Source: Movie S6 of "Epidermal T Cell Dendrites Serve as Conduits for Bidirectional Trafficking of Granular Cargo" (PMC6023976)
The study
The authors label intracellular granules of dendritic epidermal T cells (DETCs, γδ T cells with long projections called dendrites) in the ear skin of living, anaesthetised mice, and study granule behaviour by time-lapse confocal microscopy and photobleaching.

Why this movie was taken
It is a photobleaching experiment on dendrite ends in a healthy IL2p8-GFP mouse, in which GFP in the epidermis is found only in DETCs. Fluorescent anti-Vγ5 T cell receptor antibody (AF555) was injected into the ear skin 6 days earlier, so that it was taken up into granules. Three separately recorded cells are combined in one view. The opening view shows GFP coloured by depth (blue apical, red to pink basal); the other view shows AF555 in a fire palette (0 to 255, black/blue low, yellow/white high) with a white cell outline, probably drawn from GFP. White rectangles mark the photobleached areas. The printed clock (min:sec) runs from 00:00 to 07:40; frame interval probably 20 s. Scale bar 10 µm.

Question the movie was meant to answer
What happens to the anti-TCR granule signal inside and outside the bleached areas over the following minutes?

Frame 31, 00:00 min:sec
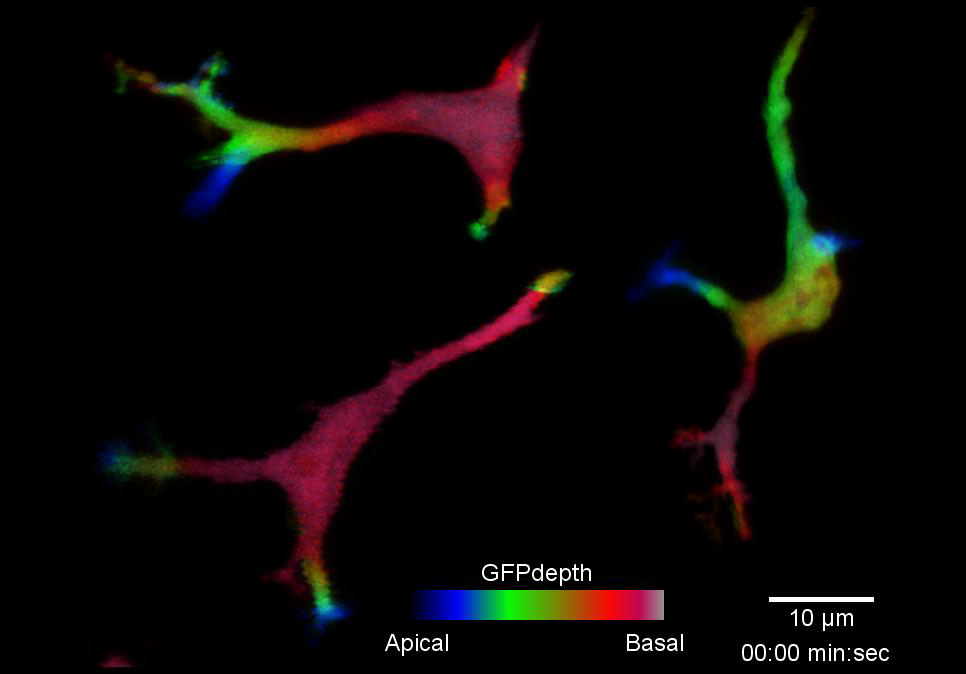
Dendritic epidermal T cells are resident γδ T cells that sit among keratinocytes and survey them through long dendrites. In other work on healthy skin, T cell receptors signal continually in clusters on these projections, which anchor the dendrites and point them toward the apical surface (PMC7729629). Receptor bound by the antibody injected six days ago has been internalised, so AF555 now marks granules that probably belong to the endosomal-lysosomal pathway. Bleaching the granules at dendrite ends will erase their label without removing them. Signal would return if labelled granules arrived from elsewhere in the cell, and would stay absent if the residents were held in place and little was delivered.

The three cells, recorded separately and so not true neighbours, are intact and well extended. Cytosolic GFP fills each one without a break from body to tips. Two cells keep their bodies basally and send dendrites up to more apical endings, some of them branched or frayed, though the longest dendrite of one climbs only to mid-depth. The third has its body at mid-depth and reaches both ways: two short projections go apically, a long dendrite runs through the middle layers slightly apical to the body, and a dendrite bearing fine side branches descends basally. GFP reports shape and depth only, so granule positions and any bleaching cannot be judged yet.

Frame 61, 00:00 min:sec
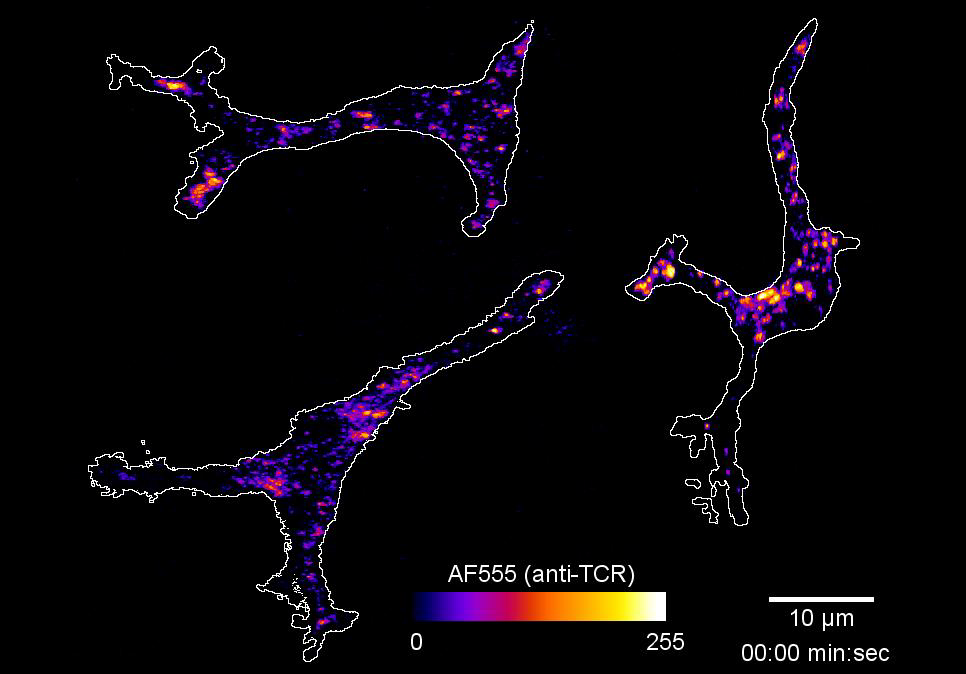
No time has passed; the view now shows where each cell stores its internalised Vγ5 receptor label. AF555 sits in discrete puncta rather than evenly along the outline, as expected if six days of uptake have moved the antibody from the surface into vesicles, though this view alone cannot prove that every spot is internal.

The distribution is polarised in two of the cells. In the first basal-bodied cell, a dense cluster fills the most apical dendrite end and a smaller bright one sits in the sister branch beside it. The mid-depth cell packs bright granules into one apical end and its body, strings more along its long mid-depth dendrite, and has only a few spots in its basal dendrite. That fits granules being delivered to, or retained at, apical contacts. The other basal-bodied cell fits less well: most of its label lies in the body and at dendrite bases. One of its apical endings holds a single small cluster, another almost none, and a few brighter granules lie in the dendrite that ends only at mid-depth.

No bleach rectangles are marked yet, so this is probably the pre-bleach baseline.

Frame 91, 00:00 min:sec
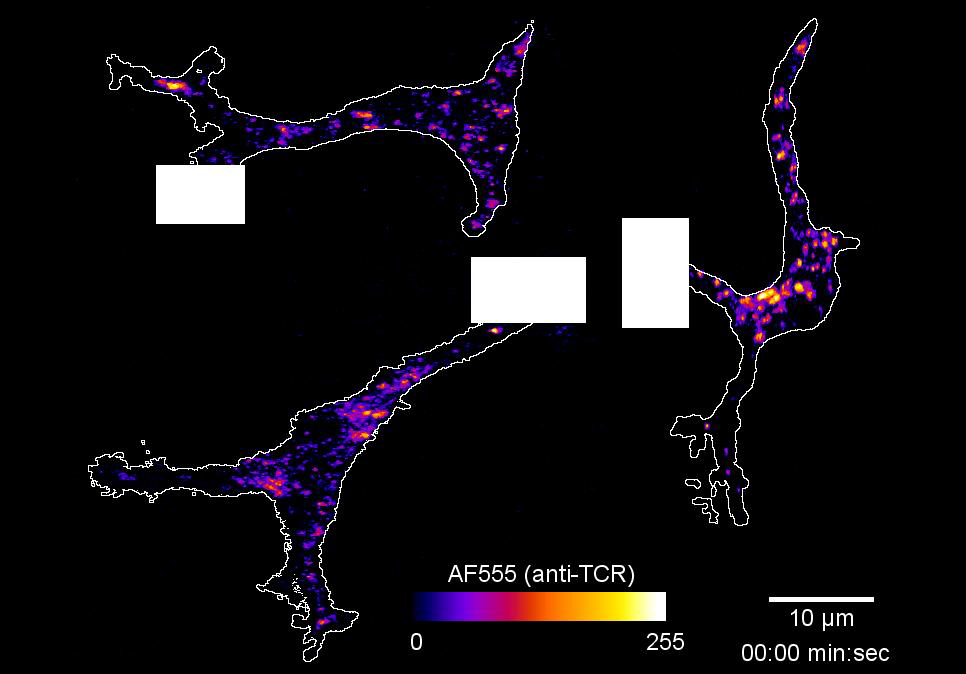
The cells themselves do nothing here. The clock still reads 00:00, and every granule and outline left uncovered is unchanged, so this step marks where the laser will destroy, or has just destroyed, the AF555 label. The boxes hide the dendrite ends, so the loss of signal cannot yet be seen.

One end is targeted in each cell, and the three tests differ. The first cell and the mid-depth cell lose sight of densely packed clusters, while the other basal-bodied cell's targeted end held only a few granules. Possible sources of replacement differ too: a string of labelled granules lies in the mid-depth cell's dendrite just behind its target, a single bright granule sits just short of the sparse end, and only dim puncta lie beside the first cell's target. That cell's untreated sister branch keeps its bright granule, a useful control for general fading or movement out of focus.

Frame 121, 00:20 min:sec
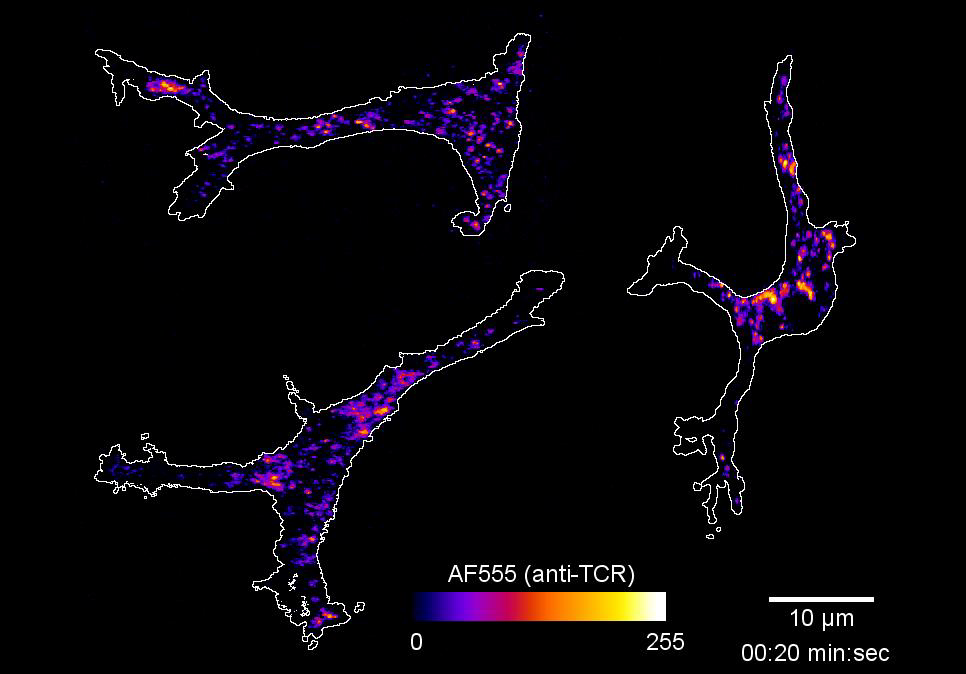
The three dendrite ends have lost most of their AF555 label while the dendrites themselves survive. Each outline still encloses its targeted tip, but the dense clusters of the first and mid-depth cells are gone. The bright cluster in the first cell's untreated sister branch persists, so general fading is not the cause. The granules are probably still there but dark.

Faint puncta remain in the first cell's bleached branch, and one dim spot sits in the sparse end. At this first post-bleach time they could be incompletely bleached residents or early arrivals.

Granules outside the targets rearrange within 20 s. The bright granule just short of the sparse end is no longer there, with a dimmer one about 2 µm nearer the body. Inward transport or partial bleaching at the edge could explain this. The mid-depth cell's long untreated dendrite appears about 4 µm shorter and its tip granule has gone, through retraction or a shift in tissue or focus.

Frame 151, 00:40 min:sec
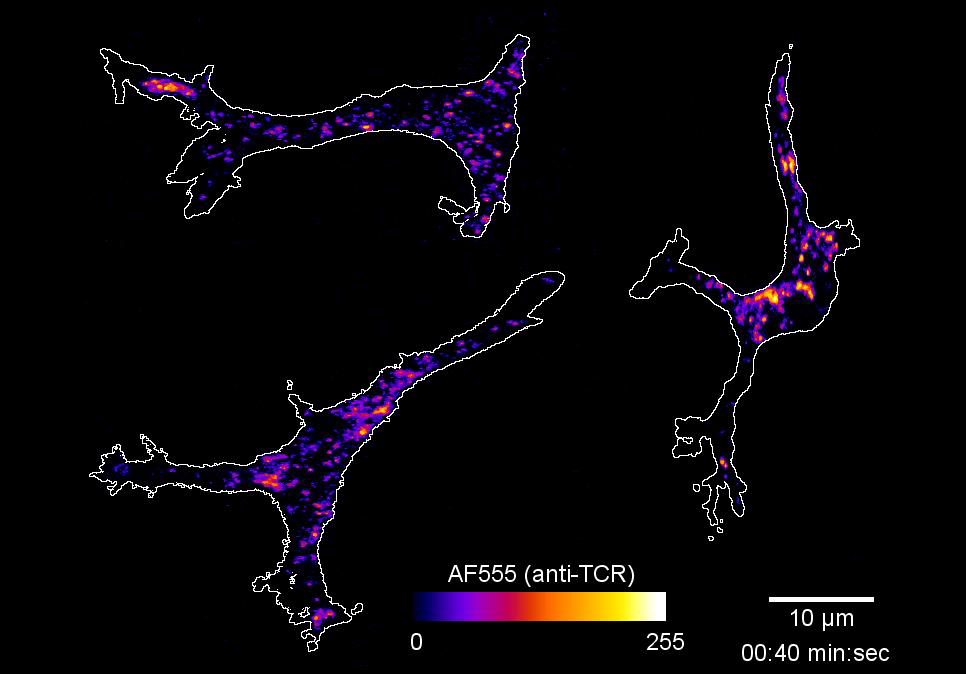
The bleached dendrite ends show no clear refilling with labelled granules 40 s into the clock, although granules elsewhere stay bright. The first cell's target contains only scattered dim puncta, and the dense cluster in its untreated sister branch persists. The mid-depth cell's target is nearly dark even though its string of labelled granules still lies just behind it. The third target again has about one dim spot, and a faint pair just short of it is slightly clearer. That could be an arrival or a change in focus. So early on, neither fast delivery nor mixing with neighbouring granules replaces the lost label.

Mobility differs within cells. Puncta in the first cell's dendrite shaft redistribute, too crowded to track singly, while the mid-depth cell's bright pair in one dendrite and spot in its basal dendrite hold position. Meanwhile the first cell's bleached end looks more deeply cleft and a small projection appears near its body, which suggests continued membrane remodelling, though thresholded outlines exaggerate such edges.

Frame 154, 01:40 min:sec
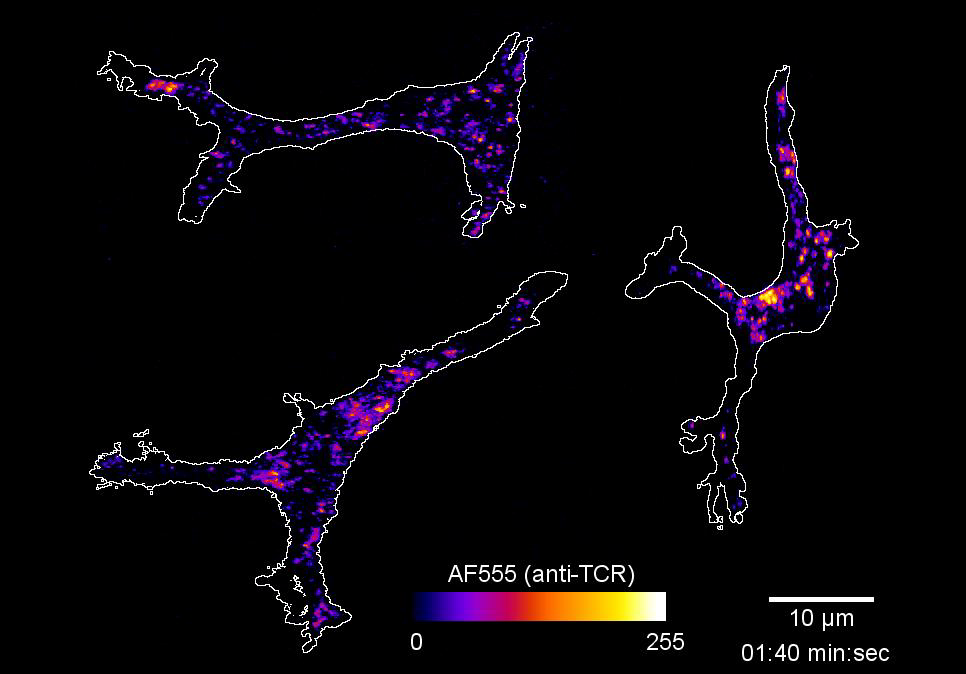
The bleached ends still keep out most labelled granules, but the first ones cross into a bleached zone after a minute of movement behind it. In the dendrite with the sparse end, a small bright granule group advances about 1 µm per 20 s from 00:40 to 01:20, and by 01:40 its leading part lies about 2 µm nearer the tip, just inside the zone. This is probably short outward transport, though individual identity is uncertain. The first cell's target gains only a few dim puncta while its former cluster stays dark, and the untreated sister branch holds its bright cluster in place, slightly more compact. The mid-depth cell's target shows just one faint spot, with the granule string still parked behind it.

Label is also mobile in the mid-depth cell's basal dendrite: a bright spot appears in one terminal prong at 01:00 and dims by 01:20, and at 01:40 the brightest spot lies about 2.5 to 3 µm nearer the body while the side branch stays put. A punctum also appears in that branch. The granule pair in the long dendrite only rearranges locally.

The first cell's cleft end becomes a single finger and the projection near its body disappears by 01:00, so those were short-lived membrane changes. Tips can therefore remodel without being refilled.

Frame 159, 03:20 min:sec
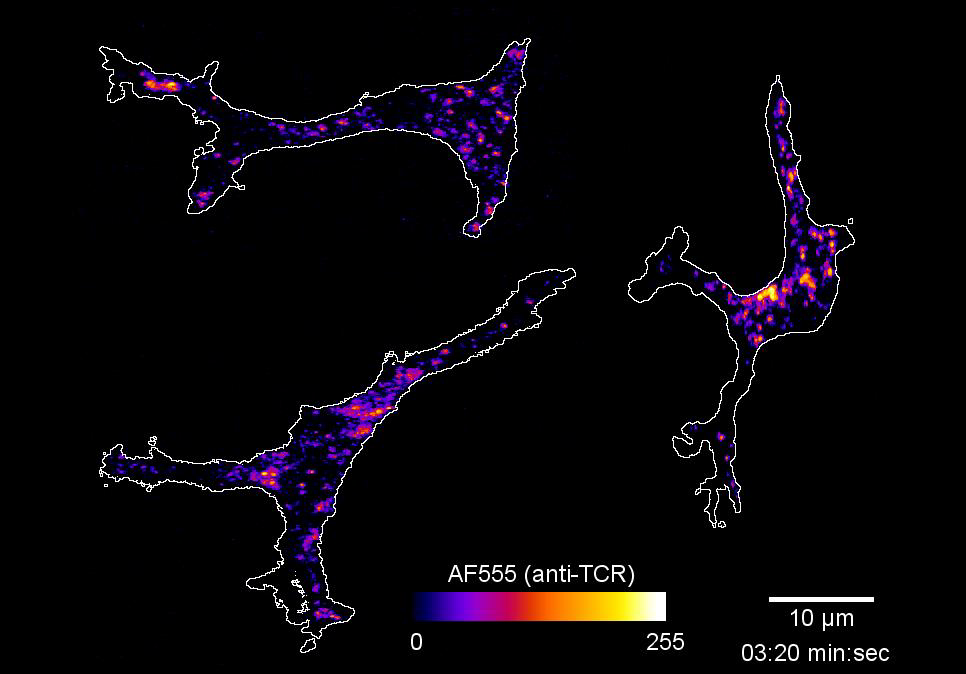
By just over three minutes, exchange into the bleached ends is still slow and patchy, which points away from a freely mixing pool. The mid-depth cell's target remains almost dark despite labelled granules just behind it. The first cell shows the clearest lasting return: puncta gather at the base of its bleached branch from 02:20 to 03:00, and a small cluster appears near the tip at 03:20. This may be delivery from the shaft, but identity is lost between frames, and the cluster is far weaker than the one still in the untreated sister branch.

The sparse end gains label and then loses it. At 02:00 a compact granule group sits inside the near edge of its bleached zone. It then separates: one punctum slips about 2 µm back toward the body by 03:20, while fainter ones stay farther out. The outward shift was therefore not sustained delivery; traffic here looks bidirectional, probably by motors on microtubules.

The mid-depth cell's long dendrite shortens by about 1 µm and its tip granule moves back with it, suggesting the granule is carried with the retracting end. Its basal spots hold position.

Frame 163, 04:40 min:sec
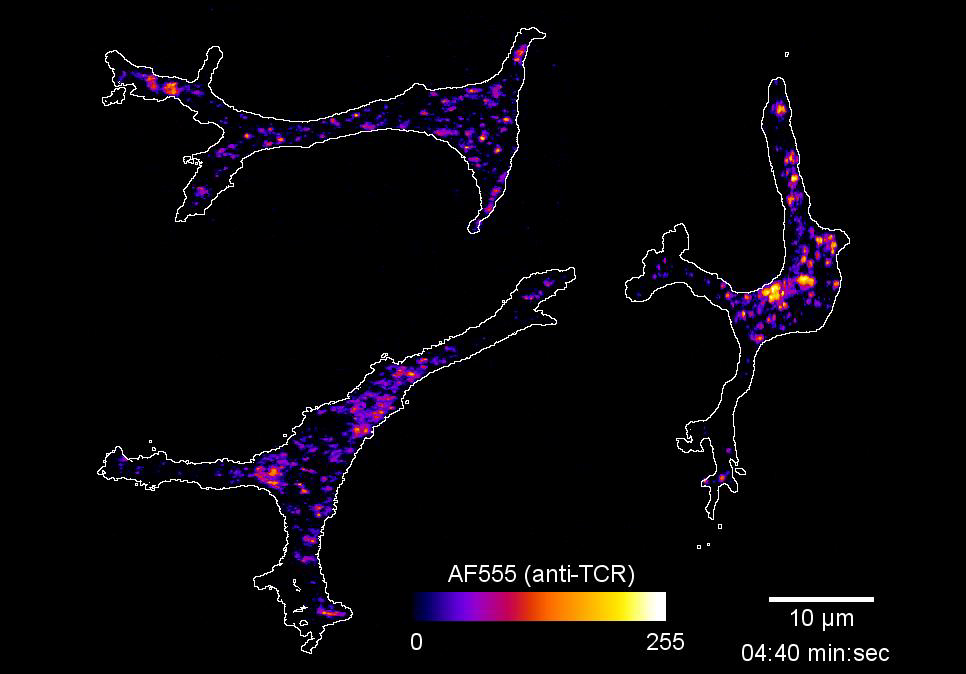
Labelled granules now collect, at least briefly, in two of the three bleached ends, so delivery to the tips does occur and the weaker step may be holding what arrives. The first cell's returned cluster is strongest at 03:40 to 04:00, at about a fifth of the label bleached there, then weakens to about a tenth by 04:40. The sparse end takes up several small granules from 04:00 and keeps them to 04:40, a little over a third of its small original content. The mid-depth cell's target gains only a few dim puncta. Movement in depth could add to these swings.

Inward traffic continues too. In the dendrite leading to the sparse end, a punctum shifts toward the body by about 2 µm per 20 s from 03:20 to 04:00, then fades near the label by the body at 04:20. About 0.1 µm/s in one direction suggests motor-driven transport, probably on microtubules, if the same granule is being seen each time. The middle of that shaft is left almost empty.

The first cell's sister branch loosens its bright cluster into two spots but keeps it in place. The mid-depth cell's basal spots now sit about 1 to 2 µm nearer the tip and one appears in a terminal prong. They probably moved outward, as the fine terminal branches remodelled around them, though their identity is uncertain.

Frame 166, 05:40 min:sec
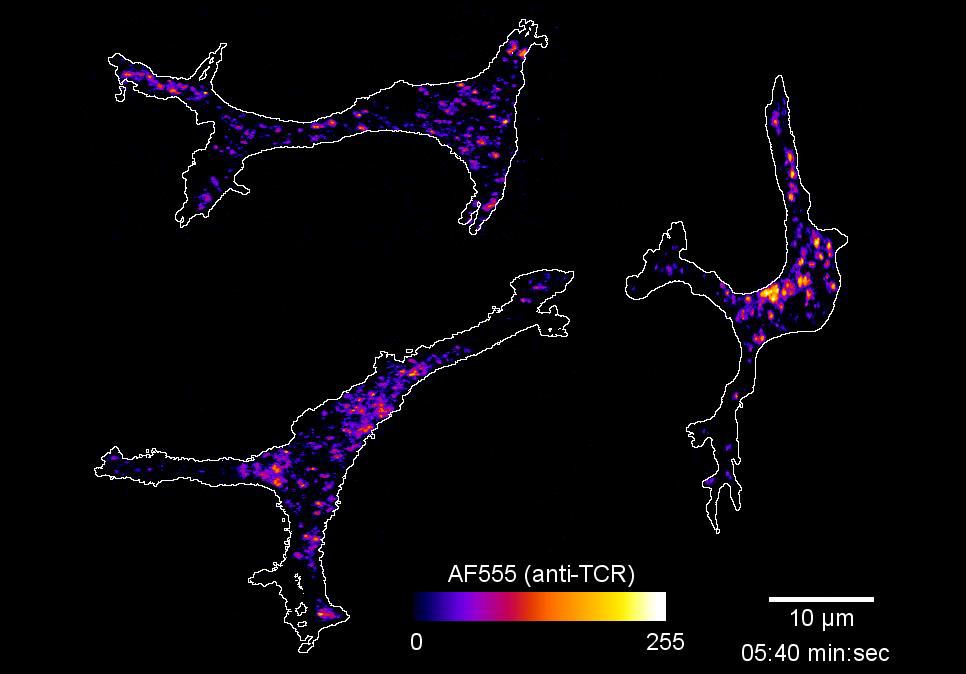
Five minutes on, returned label in the bleached ends comes and goes, and neither originally dense cluster has been rebuilt. The sparse end reaches its highest level so far, with two bright granules inside its zone at 05:00 and a compact group at 05:20, roughly half of its small original label, before thinning by 05:40. The first cell's bleached branch shows a cluster near the tip again at 05:00, with another group at its base, but by 05:20 to 05:40 this has dispersed into fainter puncta. The mid-depth cell's target still holds only dim puncta. Arrivals therefore seem poorly retained, though movement in depth may also affect brightness.

The untreated sister branch qualifies the idea of anchoring. Its two bright spots loosen into a chain of smaller ones strung along the branch, with some label now nearer the tip. Granules there may jostle locally while staying confined to the branch, which would still keep exchange with the shaft low.

In the mid-depth cell's basal dendrite, the spots near the tip dim as a brighter one appears several micrometres nearer the body. This may be inward transport, but a granule arriving from the body is equally possible. The basal ending itself divides into two longer prongs, the first cell's bleached branch grows a small side projection, and the spur beside the sparse end broadens into a ragged side branch, so bleaching has not stopped membrane remodelling.

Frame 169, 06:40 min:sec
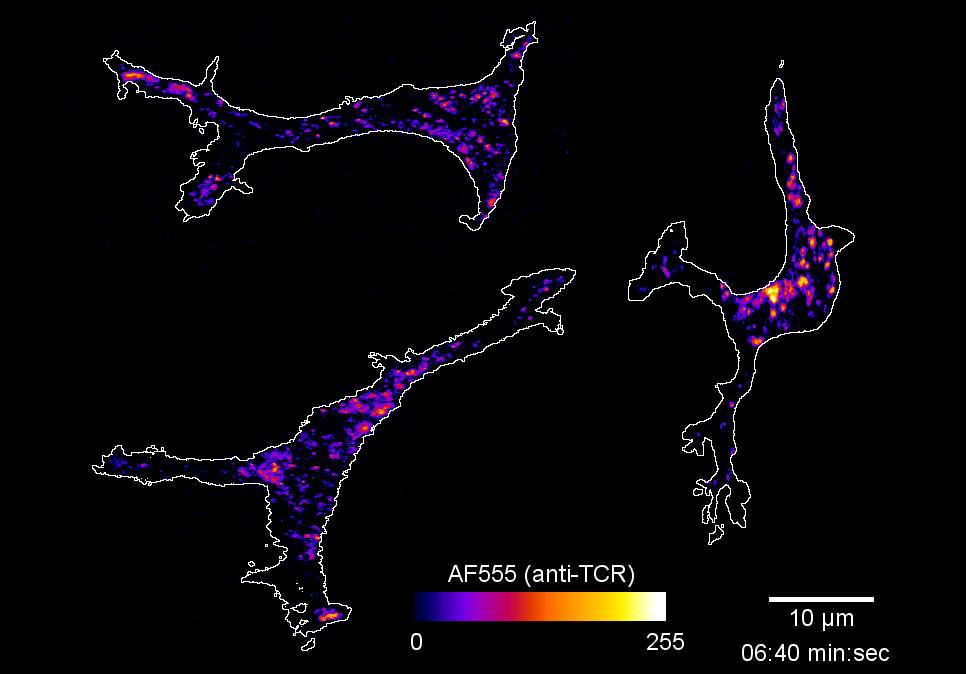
The first cell's bleached branch now shows its clearest return of labelled granules, close to a quarter of what was bleached. Puncta are scattered along it at 06:00, one brighter spot lies near the tip at 06:20, and a loose group of several occupies the end by 06:40, while the neck leading into the branch has largely emptied. Labelled granules have probably moved in from the shaft, though identities are lost between frames and movement in depth could contribute. Earlier groups here, last seen at 05:00, dispersed, so lasting capture is unproven.

The untreated sister branch gathers its chain of granules back into a bright cluster near the tip and a weaker one behind it, consistent with local jostling within a confined pool.

The sparse end dims at 06:00 and then regains several small puncta, so its content keeps turning over or changing depth. The mid-depth cell's target still holds only a few dim puncta, so recovery differs between cells. Its basal ending frays into more fine prongs, but few granules follow, so membrane remodelling there does not require much labelled cargo.

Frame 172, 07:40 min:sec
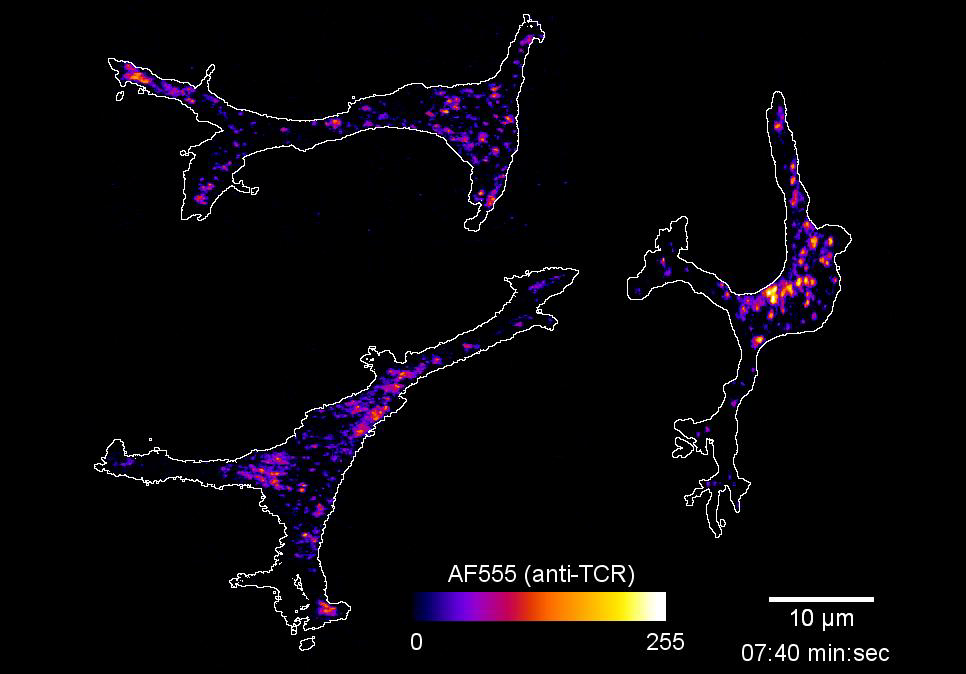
The first cell now holds its returned granules in the bleached branch instead of losing them again. The loose group tightens into a brighter cluster near the tip at 07:00, elongates by 07:20, and at 07:40 still occupies the end, with dimmer puncta trailing back toward the neck. The groups at 04:00 and 05:00 thinned within a minute, so this longer stay suggests incoming granules can be retained near a tip, probably by local capture, although spots may be exchanging between frames. The replacement remains weaker than the cluster in the untreated sister branch, where the second, weaker cluster spreads out.

The sparse end fills again at 07:00 to 07:20, to nearly half its small original label, then falls back to a dim streak by 07:40. The mid-depth cell's target keeps only a few dim puncta while labelled granules remain behind it. About seven minutes of recording thus show slow, unequal exchange, not a freely mixing pool.

The mid-depth cell's long dendrite pulls back by a little over 1 µm, but its bright distal granules stay within about the range they occupied a minute earlier. Here the tip retracts toward its cargo rather than visibly carrying it. Its basal prongs regroup with little label following.

